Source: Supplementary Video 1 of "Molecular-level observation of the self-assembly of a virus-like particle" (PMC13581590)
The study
The authors use mass photometry, a label-free light-scattering method that weighs single molecules, to study how a purified engineered protein shell (mi3-VLP, 60 identical monomers arranged as 20 trimers) is built. No cells are filmed.

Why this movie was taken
It is part of the description of subunits on a flat surface. His-tagged mi3 subunits are tethered to a supported lipid bilayer, where they diffuse in two dimensions. Left: median-subtracted image; protein appears as dark spots, and stronger contrast means greater mass. The red line appears to be the recent track of the followed particle (not explained in the caption). Middle: raw mass of that particle (kDa) against time; dashed lines mark expected masses of oligomeric states, about 120 kDa (one trimer) apart. Right: model structure matching the measured mass, with its oligomeric state written below, counted in trimers (2-mer = two trimers). Acquired at 270 Hz; about 5 s in total, clock at top left. Scale bar 1 µm.

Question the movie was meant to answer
Does the mass of a single tethered particle change over seconds, and if so, in what direction and by how much?

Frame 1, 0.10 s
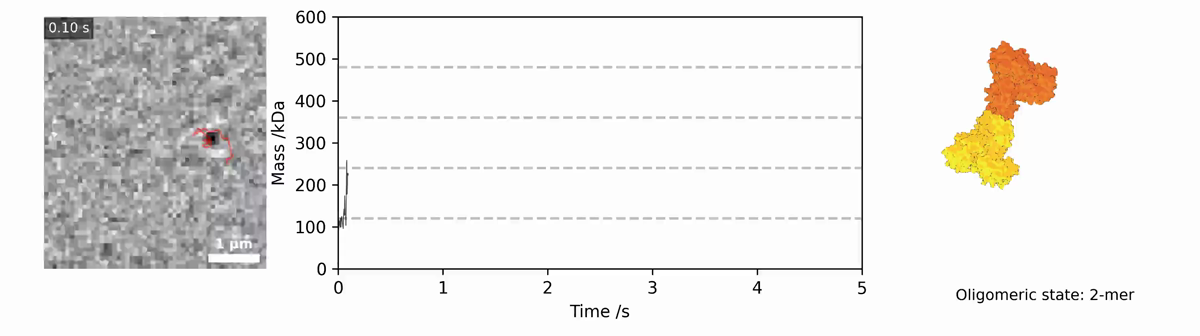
The protein here is mi3, an engineered shell whose 60 identical monomers are grouped into 20 trimers; the trimer, about 120 kDa, is the building block. Trimers join side to side through a designed contact. In the closely related parent cage I3-01 this contact is mainly hydrophobic, and the finished cage is very stable (PMC9801105). In the complete shell each trimer touches three neighbours, closing a dodecahedral cage of roughly 2-2.4 MDa. Here His-tags, probably gripping nickel-chelating lipids, hold the subunits on a fluid bilayer. They can still slide and collide, but the flat membrane may hinder the curvature a closed cage needs. Because scattering contrast scales with mass, the experiment can ask whether one particle gains or loses whole trimers, and whether a single contact, without the rest of the cage, lasts.

The followed particle is mobile, wandering over less than a micron in its recent track, as expected for a protein anchored to fluid lipid. It began as a single trimer, with its mass near 120 kDa, and within the first 0.1 s jumped to around 240 kDa, the mass of two trimers. The simplest reading is that a second trimer has just bound, though its arrival is not resolved. So brief a rise could also be noise or two unbound trimers passing within one diffraction-limited spot; persistence at this level would favour a real bond.

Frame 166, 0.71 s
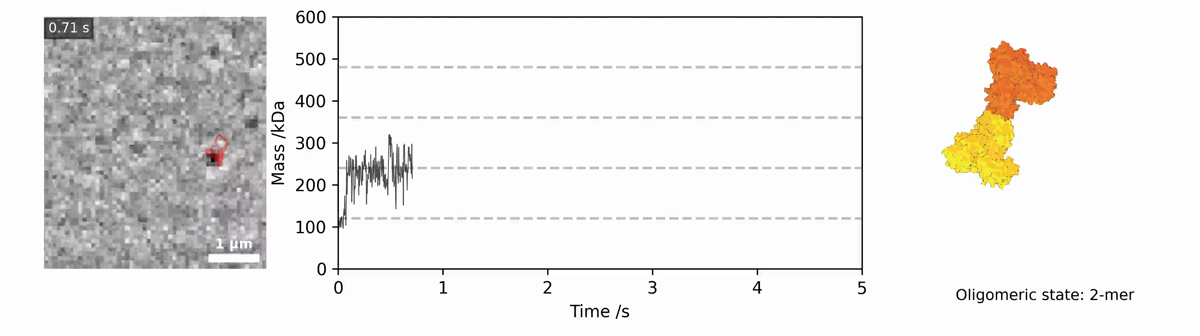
The two trimers have stayed together as one particle for about 0.6 s, which supports real binding over the chance overlap raised earlier. The mass holds near 240 kDa while the particle keeps wandering over the bilayer, covering a few hundred nanometres within each short track. Two unbound trimers moving independently at that pace would probably drift out of a shared diffraction-limited spot within tens of milliseconds. The interface therefore seems to outlast many diffusive steps, although dissociation and rebinding too quick to resolve cannot be excluded.

Single readings scatter by tens of kDa, and the dips toward 150 kDa recover at once, so no trimer has been lost. Near 0.5 s the mass briefly reached about 320 kDa, short of the three-trimer level, then fell back. That could be noise or a neighbour passing close by, but it is not stable growth. The dimer probably still has open binding edges, so it may simply not have met and captured a third trimer yet.

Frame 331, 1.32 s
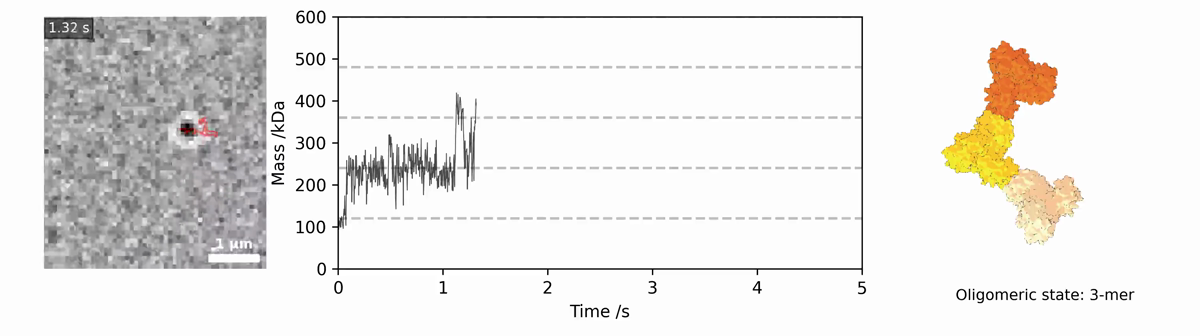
The two-trimer particle has begun to engage a third trimer, but that contact is not yet stable. The pair stayed near 240 kDa until about 1.12 s, so its bond has lasted roughly a second. The mass then jumped within a few readings to about 360-420 kDa, held there for some 0.08 s, fell back to around 240 kDa by about 1.22 s, and after a brief partial rise climbed again to near 400 kDa at the end. The steps of more than 100 kDa fit one trimer arriving, leaving and returning, and the model now shows a 3-mer.

A faint spot, probably a lone trimer, lies about 0.5-0.8 µm from the particle on and off from 1.12 to about 1.28 s, both while the mass is high and after it drops. It was separate during part of the high level, so it cannot be the bound trimer throughout; it may be a further subunit in reach, or trimers may be swapping places. Confinement to the membrane would favour such repeated encounters. Weak binding and rebinding, or optical overlap without a bond, could both explain the flicker; a sustained 360 kDa level would favour binding. In the shell geometry the smallest ring has five trimers, so a third trimer probably gains only one interface.

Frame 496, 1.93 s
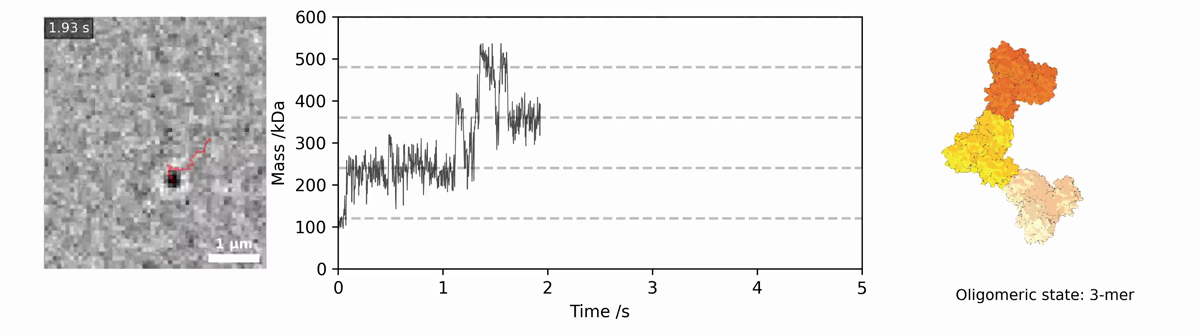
The assembly has tried out a fourth trimer and lost it, but it has kept a third. The mass climbed from near 400 to over 500 kDa by roughly 1.36 s and stayed near the four-trimer level for some 0.15 s. It then dipped to around 300-350 kDa near 1.52 s, the level of three trimers, returned to about 500 kDa within a few hundredths of a second, and fell for good just after 1.6 s. Since then it has held near 360 kDa for about 0.3 s while the particle moved several hundred nanometres. That persistence supports real binding of a third trimer, as proposed earlier.

The fourth contact looks weaker, probably a single edge-to-edge interface that opens before a closed ring can add a second bond. A faint spot about half a micron away during the dip fits a trimer leaving and then rebinding, and another, 0.6-0.7 µm away just after the final fall, fits the trimer departing, though overlap could contribute. Mass alone cannot show which trimer left, so the three now present may not include the original pair.

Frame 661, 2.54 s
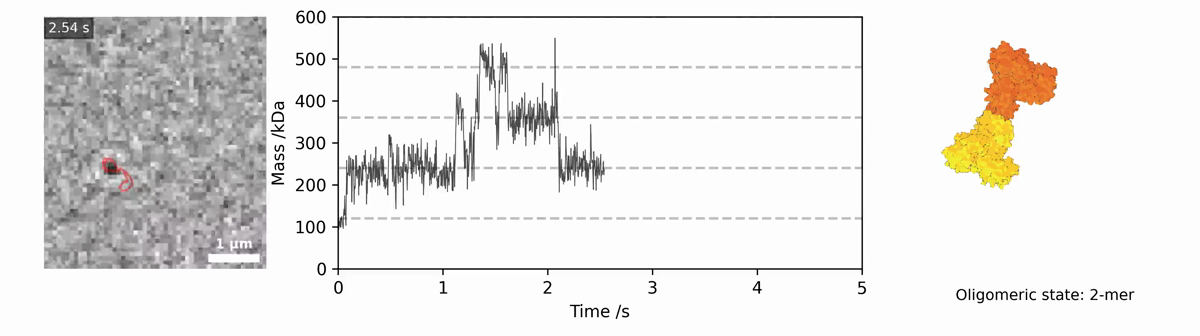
The assembly has lost its third trimer and is back to two, so its growth so far has been fully reversible beyond the pair. The three-trimer level held from just after 1.6 s to about 2.1 s, then the mass dropped by roughly 120 kDa within tens of milliseconds and has stayed near 240 kDa for about 0.4 s. A single clean step of this size fits one whole trimer detaching. A faint spot about half a micron from the particle at 2.13 s, and about 0.8 µm away at 2.17 s, could be that trimer sliding away.

The third trimer thus stayed for roughly half a second, probably because an open chain holds each end by only one weak interface, whereas a closed ring would give every trimer two. The spike to about 550 kDa just before the loss is too brief to count as binding. A short-lived object with a bright, ringed pattern appears right beside the particle at that moment, probably something passing through the solution above the bilayer, and its overlapping signal best explains the spike. Nothing shows that it caused the detachment.

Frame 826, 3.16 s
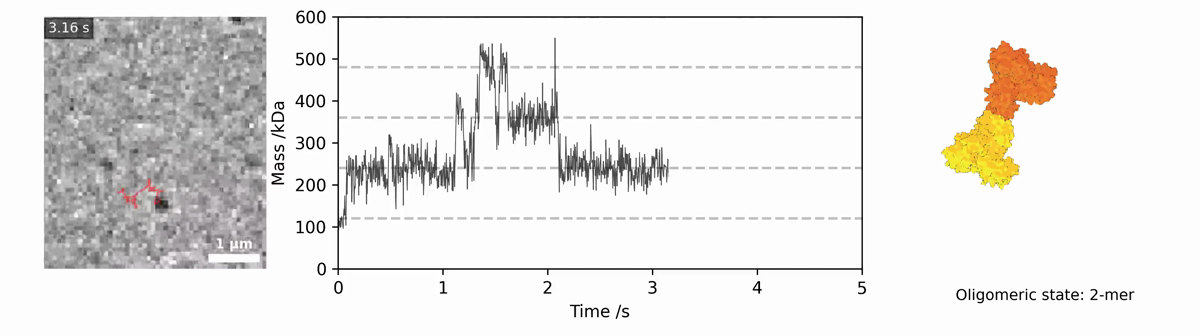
The two trimers have stayed bound and captured no new partner, so the assembly is resting as a pair. Its mass has held near 240 kDa since about 2.1 s, now just over a second, and the small rises and dips stay within the scatter of single readings. The pair is still mobile, ending more than a micron from where it was at 2.54 s, so it remains one unit while diffusing freely.

Growth is probably limited here by encounters. Faint spots, possibly other subunits, appear through most of the interval but mainly 1.3-2 µm away; the few that seem to come within a micron are seen only fleetingly, and no lasting mass step follows.

The pair need not have a special bond to outlast the half-second three-trimer state. An open chain of three has two single interfaces, and breaking either one would leave a pair, so it should decay about twice as fast. One particle's history fits this idea but cannot prove it.

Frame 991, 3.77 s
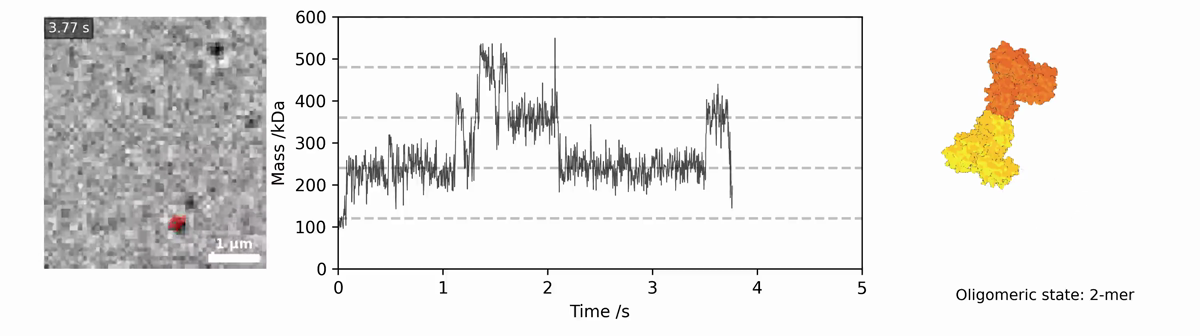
The pair captured a third trimer again and then lost it, so growth beyond two trimers remains reversible. The pair held near 240 kDa for about 1.4 s, until the mass stepped up by roughly 120 kDa near 3.5 s. It stayed around 360 kDa for about 0.2 s, long enough to favour binding over a passing overlap, then collapsed within tens of milliseconds. A faint spot about half a micron away at 3.77 s fits a departing subunit.

The last few readings fall below the two-trimer level, to about 150 kDa, although the model shows a 2-mer. Interference from the close neighbour could lower the apparent mass briefly. Alternatively, the chain split and the track now follows a single trimer, or the pair broke too; whether the mass recovers to 240 kDa should help decide.

The particle wandered little during the last 0.1 s or so, perhaps from extra lipid tethers or simply chance. This shorter stay, against half a second before, is expected scatter for random bond breakage.

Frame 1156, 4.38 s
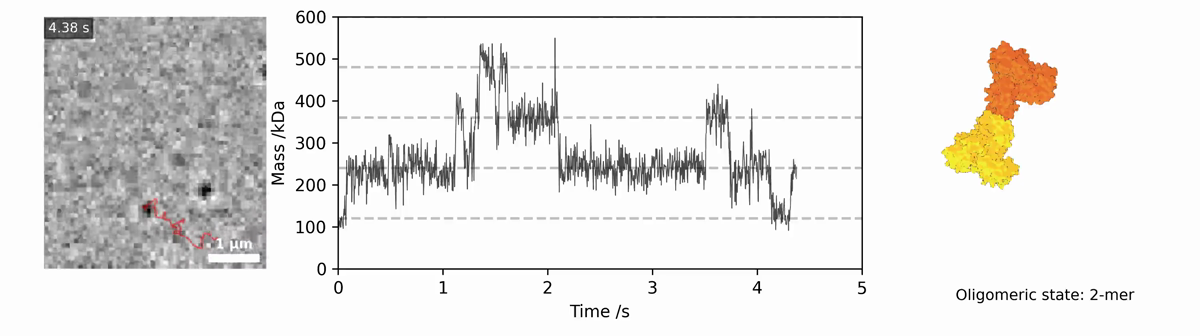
The pair itself has now apparently come apart and then re-formed, so even the first trimer-to-trimer bond seems reversible on this bilayer. The low readings at 3.77 s recovered to about 240 kDa within about 0.1 s, which argues against a broken pair then. A faint subunit was seen repeatedly about half a micron away until about 3.97 s, so its overlap may explain the large scatter and the brief spike to about 380 kDa near 3.95 s. Just after 4.1 s the mass fell to about 120-130 kDa and held for nearly 0.2 s, the first sustained single trimer since the start. It then climbed to near 240 kDa within tens of milliseconds. A faint spot 0.3-0.5 µm away shortly before the climb fits capture of that trimer, old partner or new. This level is only a few hundredths of a second old, so overlap remains possible.

The lone trimer's identity is less certain. Near 4.2 s the track ran about 0.7 µm in some 20 ms, and a spot of single-trimer strength was then seen near the old position. That could be the released partner, or the tracking may have hopped between two trimers, so the long recent track does not show that a lone trimer slides faster.

A neighbour just over a micron away seems to be assembling reversibly too: two faint spots gave way near 4.25 s to one about twice as strong, which weakened near 4.33 s as a faint spot appeared beside it.

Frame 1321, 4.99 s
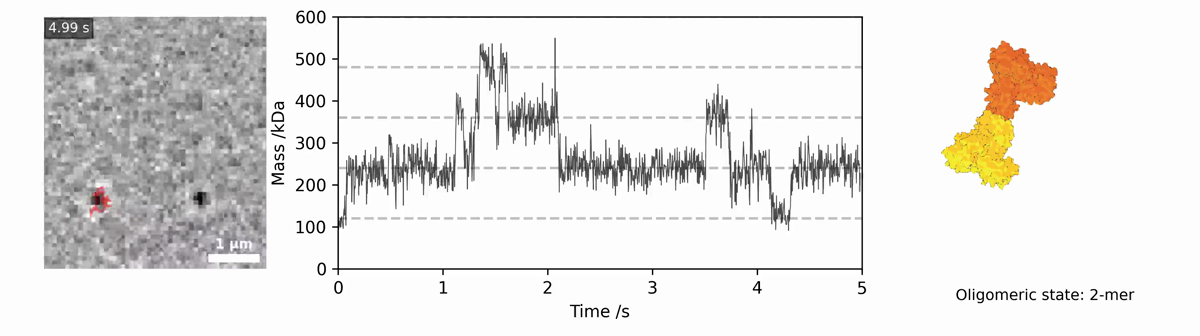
The re-formed pair has held, so the rise at 4.3 s was probably real capture of a trimer rather than the overlap left open earlier. The mass has stayed around 240 kDa for about 0.65 s while the particle moved roughly a micron. A second mobile particle stayed about 1-2.4 µm away without merging, so the steady mass is not due to that neighbour. Its contrast is about that of the followed pair and held without a lasting change, so it too is probably a pair that has found no lasting third trimer.

Over 5 s, this assembly moved both ways between one and four trimers, mostly in steps near 120 kDa, and ended as a pair with no lasting growth toward the 20-trimer shell. Single-interface bonds probably break before enough partners arrive to close a five-trimer ring. In the companion Supplementary Video 2, a five-trimer ring on a bilayer kept its mass for over 90 s and then grew into a full shell after subunits were added in solution. A flat membrane therefore need not block closure once a ring exists. Scarce subunits, or tethers that hold every trimer flat, could still contribute here, but one particle cannot separate these causes.

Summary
Trimers of the mi3 shell, about 120 kDa each, slide on a lipid bilayer, where they meet and bind edge to edge. The followed particle started as one trimer and became a pair within 0.1 s. It stayed a pair until about 1.12 s, then flickered to three trimers. From about 1.36 to 1.6 s it mostly held four trimers, with one brief dip to three. It kept three until about 2.1 s, when one detached. The pair then lasted about 1.4 s, held a third trimer from roughly 3.5 to 3.7 s, and lost it. Just after 4.1 s the mass dropped to a single trimer, and by about 4.35 s it had returned to the two-trimer level, where it stayed to the end. A neighbour seemed to gain and lose trimers too, near 4.25-4.33 s.

Growth was thus reversible throughout and never lastingly passed four trimers. Open chains probably rest on single, short-lived contacts that break before a five-trimer ring, known from the shell's geometry, can close and give each member two. In the companion Supplementary Video 2 such a ring kept its mass for over 90 s, which fits this idea.

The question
Yes, the mass of this tethered particle changes over seconds, and in both directions. It ranged from about 120 to about 500 kDa, mostly in steps near 120 kDa, so whole trimers appear to join and leave. The net gain was one trimer, nearly all of it in the first 0.1 s.

The movie answers clearly for this particle. The 1.32 s frame shows first gains, 2.54 s shows the four- and three-trimer levels and a loss, 3.77 s shows another gain and loss, and 4.99 s shows the whole history. It answers only partly at the molecular level: overlap could explain brief excursions, the single-trimer stretch at 4.1-4.3 s may include a switch of the track between nearby trimers, and one particle cannot give general rates.

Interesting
1. Pairs may be more stable than chain-breaking alone predicts. The pair lost a trimer once in roughly 3.5 s; the three-trimer state lost one about three times in under 1 s. That exceeds the twofold difference expected for independent bonds, hinting that a second bond is weaker. Confidence is low: with so few events, a split this uneven would arise by chance about one time in ten. Dwell times from many particles would test it.

2. Gains and losses cluster between 1.1 and 1.6 s, before a long quiet pair. A faint subunit was seen repeatedly within a micron of the particle for much of 1.12-1.28 s, whereas from 2.6 to 3.1 s most were 1.3-2 µm away. A departing trimer may linger and rebind, or local density may be higher there. Confidence is low to moderate. Tracking neighbours and varying subunit density would separate these.

3. The pair's mass scatters more from about 3.75 to 4.1 s, just before the single-trimer level. The bond may be opening and reclosing rapidly, but a neighbour seen on and off about half a micron away from 3.77 to 3.97 s makes optical distortion at least as likely. Confidence is low. Relating scatter to neighbour distance, or FRET between labelled trimers, would test it.

